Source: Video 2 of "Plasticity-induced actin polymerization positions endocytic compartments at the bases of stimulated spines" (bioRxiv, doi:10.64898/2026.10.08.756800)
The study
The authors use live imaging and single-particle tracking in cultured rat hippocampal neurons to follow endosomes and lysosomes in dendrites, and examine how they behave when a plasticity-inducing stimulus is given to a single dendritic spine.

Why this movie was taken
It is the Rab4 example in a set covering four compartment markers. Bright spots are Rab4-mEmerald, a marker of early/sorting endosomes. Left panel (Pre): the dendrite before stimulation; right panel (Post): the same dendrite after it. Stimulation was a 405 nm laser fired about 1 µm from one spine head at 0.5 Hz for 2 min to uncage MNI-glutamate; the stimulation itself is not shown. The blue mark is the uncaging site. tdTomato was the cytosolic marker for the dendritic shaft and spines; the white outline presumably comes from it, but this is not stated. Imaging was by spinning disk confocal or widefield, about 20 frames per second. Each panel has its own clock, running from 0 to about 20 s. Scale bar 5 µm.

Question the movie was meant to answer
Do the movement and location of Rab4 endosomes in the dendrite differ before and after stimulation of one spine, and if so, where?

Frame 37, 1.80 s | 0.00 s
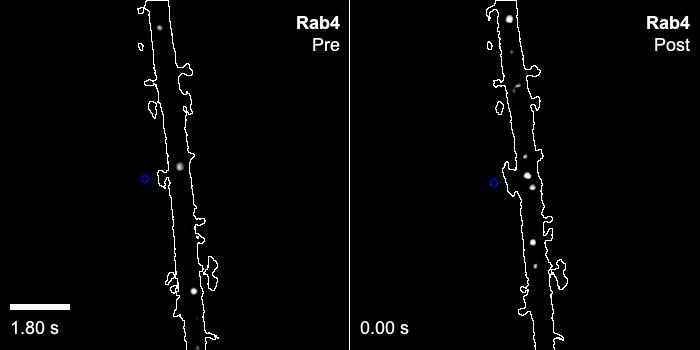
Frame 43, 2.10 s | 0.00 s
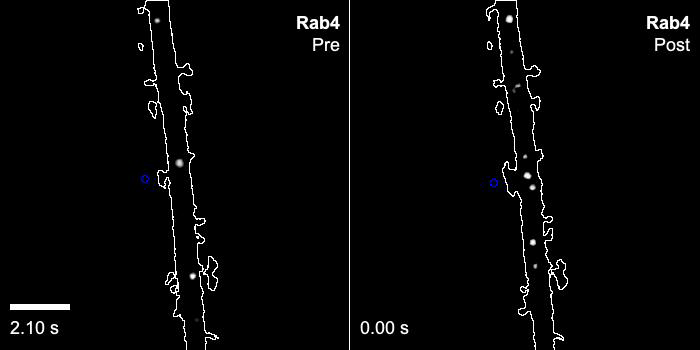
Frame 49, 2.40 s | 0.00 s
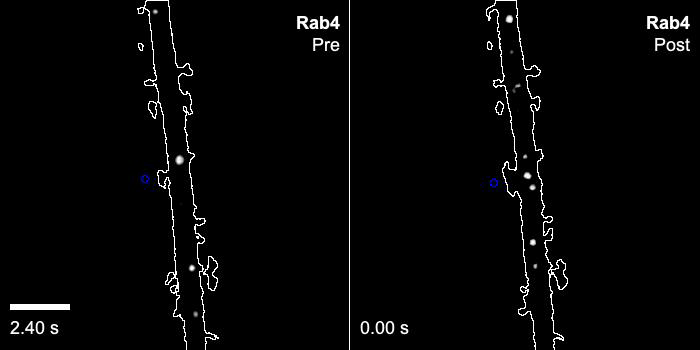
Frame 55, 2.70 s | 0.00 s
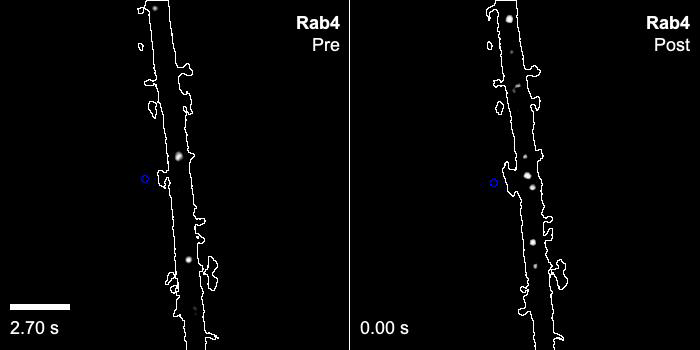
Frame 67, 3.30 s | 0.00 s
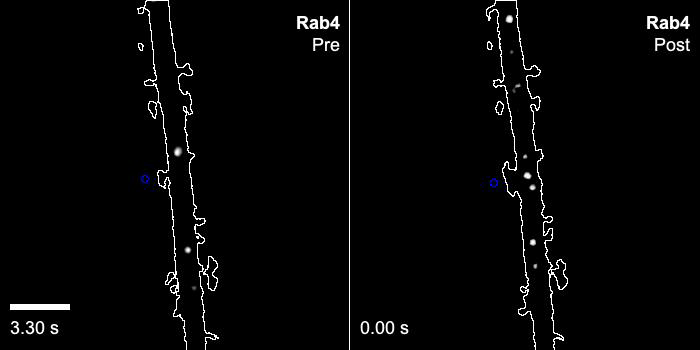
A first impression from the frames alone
One small shaft site slows or holds a Rab4 endosome at three separate times, twice before stimulation. Frames: the large Pre endosome slows to about 1 µm/s from 1.8 s and nearly stops at about 2.7-3.0 s. After the 9.5 s split, the bright body settles at about the same place (within roughly 0.1-0.4 µm by eye) and stays for the last 10 s. In Post, the outermost member of the parked cluster sits at nearly the same shaft position throughout. Earlier notes treated the first slowing as not site-specific; comparing positions suggests a recurrent stopping point that exists before uncaging. Known from other work: actin patches at spine bases can stall dendritic lysosomes. Inference: a pre-existing actin, microtubule or ER feature, possibly belonging to the opposite stub rather than the target spine, gates Rab4 traffic here, and part of the Post cluster may reflect that site rather than recruitment by glutamate.

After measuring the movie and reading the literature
Endosome parked near spine before stimulation
In one dendrite, a Rab4 endosome settled about 2 µm from the target spine before glutamate was released, and a spot sits at nearly the same place afterwards; of three endosomes that reached that place beforehand, one stayed, one paused briefly and one passed straight through, so a special stopping site is not shown.

The claim that a fixed site stops Rab4 endosomes needs three things: more stops at one place than chance gives, independent carriers, and a structure there. The last cannot be tested, because this movie carries no actin, microtubule or ER label. The first is weak and the second is met by at most two carriers.

I tracked the spots in both panels, registered by the outline to 0-2 px. Of three Pre carriers that reached the place, one parked, one paused for about 0.3 s and one passed. Carrier A nearly stops at 2.7-3.0 s at y 156.3. Carrier B arrives at about 9.7 s at y 156.5. Carrier C, split from B, crosses at about 5 µm/s. B is not fixed: it slips back 0.6 µm and returns, appears as two bodies, dims and wanders. A and B also pause elsewhere.

Shuffling A's pauses along its path puts one within 1 px of B's park in 3-5% of trials and within 3 px in 10-16%. All-pair tests give P 0.05-0.22, and Post sites do not match Pre pauses better than chance. The place was chosen after viewing.

The Post body is not a clean third event. B was there when Pre ended, so it may simply have stayed. In the one mock movie, four of six parked bodies keep their place, against 0.5 expected. Against this, none of three Pre bodies is matched in the two stimulated movies checked (0 of 2, 0 of 1), and a Post body would fall within 1-4 px of B's last position by chance in 4-18% of trials. A replacement therefore remains open, and Fig. S6E shows that paused Rab4 endosomes often resume transport before stimulation.

What survives is narrow: in this dendrite a Rab4 endosome occupied the place before stimulation, so one of the three Post bodies near the spine need not have been recruited. Nothing was parked at the other two places in the last 5 s of Pre. The place is about 2 µm from the spine base, at the edge of the paper's zone. The paper's result rests on nine experiments with mock and latrunculin controls, and already counts endosomes present beforehand (Figs 1E, S6A, S10), so it is not upset. Fig. 1C draws all Pre tracks as active transport and so does not show the parking.

Stable actin patches that stall lysosomes in unstimulated dendrites are published. Even if the site were real it would be a new cargo for a known kind of stop. A long unstimulated recording with an actin label and many carriers would decide.

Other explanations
1. Local pre-existing stop site (actin patch, microtubule end, ER, opposite stub), about 20%. For: A-B medians agree to about 0.1 px; stable actin patches stall organelles in unstimulated dendrites. Against: 1 of 3 carriers passed; B slipped off 0.6 µm; the 10.7 s dwell peak is almost all one carrier; site chosen after viewing; cause untested.
2. Different endosome in Post, captured by stimulation-induced actin at a coincident place, about 20%. For: two other Post bodies lie where none was parked at the end of Pre; chance level 4-18%; Tractin expansion spans about 20 µm, so it would cover this place (Fig. S7C); Pre paused Rab4 endosomes often resume transport (Fig. S6E). Against: the place was occupied when Pre ended.
3. Registration, drift or display artefact, about 5%. Against: outlines align to 0-2 px and the bodies move. B's fading may be defocus or bleaching, unresolved.

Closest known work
Nearest, PMC6669925 (van Bommel 2019; passages opened): in unstimulated rat hippocampal dendrites, lysosomes stop, reverse or anchor at shaft and spine-base actin patches that keep their place for 60 min; KIF17-driven peroxisomes also pause there. Same: stop points without stimulation. Differs: labelled actin, other organelles. Left as new: only that one Rab4 endosome parked, and another paused briefly, at one place near a spine before stimulation, cause untested. PMC11326776 (Wong 2024; passages opened): GluA1 vesicles confined near sLTP sites by shaft actin; differs in cargo and in being stimulation-induced. Goo 2017: not opened, known here only as cited. PMC2808209 (GRASP-1/Rab4): listing only, not opened.

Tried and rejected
First kymograph and linking runs failed because outline pixels were detected as spots; redone with a bent axis and outline mask. Carrier E failed to link in a check and was relinked in a check. B and E also coincide at y ~247 (E 0.3 s); counted in the pair test, not pursued. The a check peak finder picks up outline pixels in Video 2 (y 286 Pre, y 273 Post), ignored; the weak single Pre peak in Video 7 may also be one, so 0 of 1 there is weak evidence. The Video 6 null treats bodies as independent along one axis.

